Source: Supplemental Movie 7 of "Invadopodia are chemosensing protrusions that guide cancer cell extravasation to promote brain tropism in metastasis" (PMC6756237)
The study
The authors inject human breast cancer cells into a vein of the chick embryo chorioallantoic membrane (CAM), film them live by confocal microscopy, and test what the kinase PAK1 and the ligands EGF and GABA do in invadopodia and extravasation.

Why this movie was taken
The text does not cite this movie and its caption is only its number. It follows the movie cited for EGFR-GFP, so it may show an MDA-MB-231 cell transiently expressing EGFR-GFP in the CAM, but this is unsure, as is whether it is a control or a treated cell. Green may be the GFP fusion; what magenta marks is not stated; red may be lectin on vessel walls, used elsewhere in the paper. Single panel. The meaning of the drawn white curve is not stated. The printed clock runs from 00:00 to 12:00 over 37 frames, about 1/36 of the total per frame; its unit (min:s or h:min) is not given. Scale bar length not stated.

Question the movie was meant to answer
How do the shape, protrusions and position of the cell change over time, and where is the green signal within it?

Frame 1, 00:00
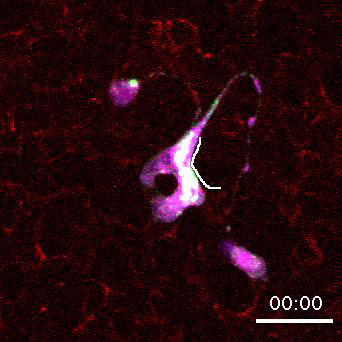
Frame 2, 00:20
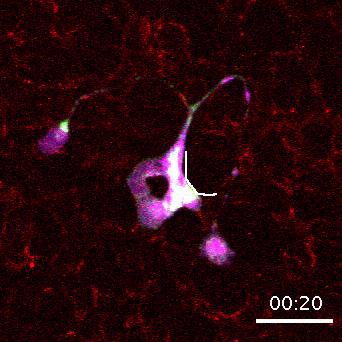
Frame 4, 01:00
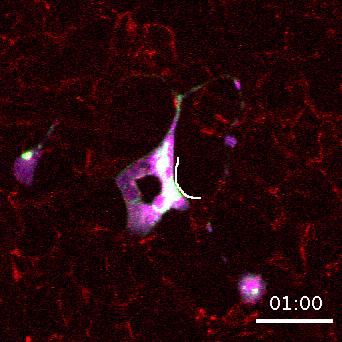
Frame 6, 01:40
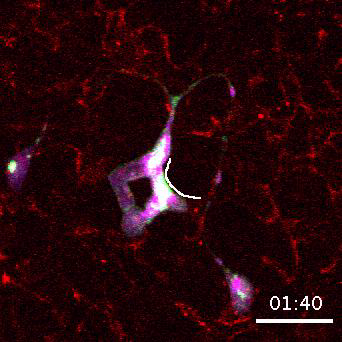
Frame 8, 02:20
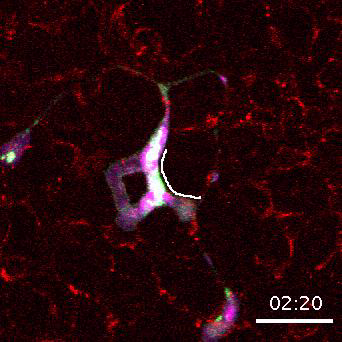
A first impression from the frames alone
A tethered satellite travels round a tissue island, reverses, and rejoins its probable parent from the other side. Frames show the second body linked by a beaded thread to the main cell's fork on one side of the lectin-poor island. It moves outward until about 02:20, reverses by 03:00, meets the main cell's spur on the other side, and ends as a dim lobe on the core at 12:00. Other work describes cancer cell fragments shed at capillary forks and carried away. Return to the parent round a tissue post is not mentioned in the background. Inference: the loop geometry of the capillary plexus could let a cell recover material it sheds. A neighbouring cell meeting the main cell by chance is the main alternative.

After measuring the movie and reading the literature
Tethered cancer-cell body moves out, then recontacts main cell
In one movie of a breast cancer cell in a chick embryo vessel bed, one of two small bodies joined to the cell by thin beaded threads moved away and came back to touch it, but the movie cannot show whether that body was a nucleus-free piece of the cell or a second cell, nor that the two fused.

What cannot be tested comes first. There is no DNA label, no depth, no label transfer and no flow marker, so this movie cannot show that the body is a nucleus-free piece, that it fuses, or what moves it. What follows is one event, in one of two tethered bodies, in one movie.

A human breast cancer cell lies in the capillary mesh of the chick membrane with two small bodies on threads towards one fork. The thread to the returning body is real: its signal exceeds optimised background paths in 9 of 9 frames. It is beaded, with up to 30% of its length at background, so continuous membrane is likely but not shown.

The excursion is also real. After correction for 44 pixels of drift, the body starts at (245,260), nears the cell in frame 2, reaches about (255,319) by frame 8 and is back at (245,265) in frame 10. Its gap to the main cell goes from 41 px to 21, 85, 76 and about zero in frames 1, 2, 4, 8 and 10.

The first reading needs two corrections. The body does not go round the island; only its thread does. And the meeting is mutual: over frames 8-10 the body moves about 55 px and the cell's spur about 27 px.

Contact opens again in frames 11 and 17 and persists in projection from frame 18. The CellTracker bridge strengthens from 0.03-0.21 to 0.30-0.72 of the body's peak, yet a dip remains. Touching is likely; fusion is not shown.

Parentage is open. A second body on the same fork and small size favour parts of one cell. Against this, the body has a lower green/magenta ratio than the cell in 9 of 9 frames, although saturation inflates the cell's ratio. It also holds a magenta-rich spot in 13 of 13 frames, green-poor in later ones, as a nucleus might be. In frames 1-6 the spot is not green-poor, and the cell has similar patches. A second cell stays a serious rival at about 0.4.

None of four comparable movies shows a remote tethered body in sampled frames; the second body here leaves the field.

Fig. 7e prints four times from this movie but not the excursion, and discusses EGFR at invadopodia. Supplementary Figures 3-6 show other experiments. The nearest paper opened, PMC12376581, reports this cell line shedding nucleus-free fragments at capillary-like forks. Re-contact was not found in a limited search. It is a lead, ambiguous and single.

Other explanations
(1) A second, small or daughter cell keeping a thread to the main cell. For: nucleus-like spot, lower green/blue ratio in 9 of 9 frames, rounded in frames 3-5, persisting dip after contact. Against: a second tethered body on the same fork; small size. About 0.4. Could not be excluded.
(2) Overlap at different depths. For: projection; gap reopens in frames 11 and 17. Against: joined in every frame from 18 to the end of that measurement, and a CellTracker bridge appears, though overlap could add signal too. About 0.15.
(3) Stage drift. Rejected: the excursion survives registration.
(4) Flow or pressure moves the body passively. Untested; compatible with the best explanation or with (1).
(5) A dying cell breaking up. For: thread fades, late blebby outline, residual beads, a separate small body in frames 36-37. Untested; compatible with the best explanation.

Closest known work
Nearest, opened in passages: PMC12376581. MDA-MB-231 and other cells shed Hoechst-negative fragments of 1.17-11.32 um at microfluidic capillary bifurcations, within seconds. Same: cell line, large pieces at capillary forks. Differs: microfluidic and with a DNA dye; no return to the parent in the passages read. Left as new: one live-embryo example of a tethered body going out and re-contacting the main cell, origin unproven.
Not opened (abstract only): PMC11042361, preprint of the same work; PMC13419584, motile anucleate neutrophil cytoplasts in lung capillaries.
Opened in passages: PMC5413977, invadopodia and extravasation in the same membrane assay; no tethered bodies in the passages read. PMC6756237, the source. Searches for pieces rejoining a parent found nothing relevant; these covered only openly licensed titles and abstracts.

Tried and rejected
Stage drift as cause: rejected by registration. First thread test: path probably ran through the main cell; repeated with the cell masked. Thread test for the other body: frames 3-6 discarded for the same reason. Nucleus test by magenta/green contrast: undecided. Fusion test by CellTracker bridge: a bridge forms but a dip remains; cannot separate overlap, adhesion and fusion. Micron sizes and speeds: scale bar and clock unit unstated, none given. Late green changes: not used because of the step at frame 25. My earlier statement that body and cell deform together was not measured and is withdrawn.

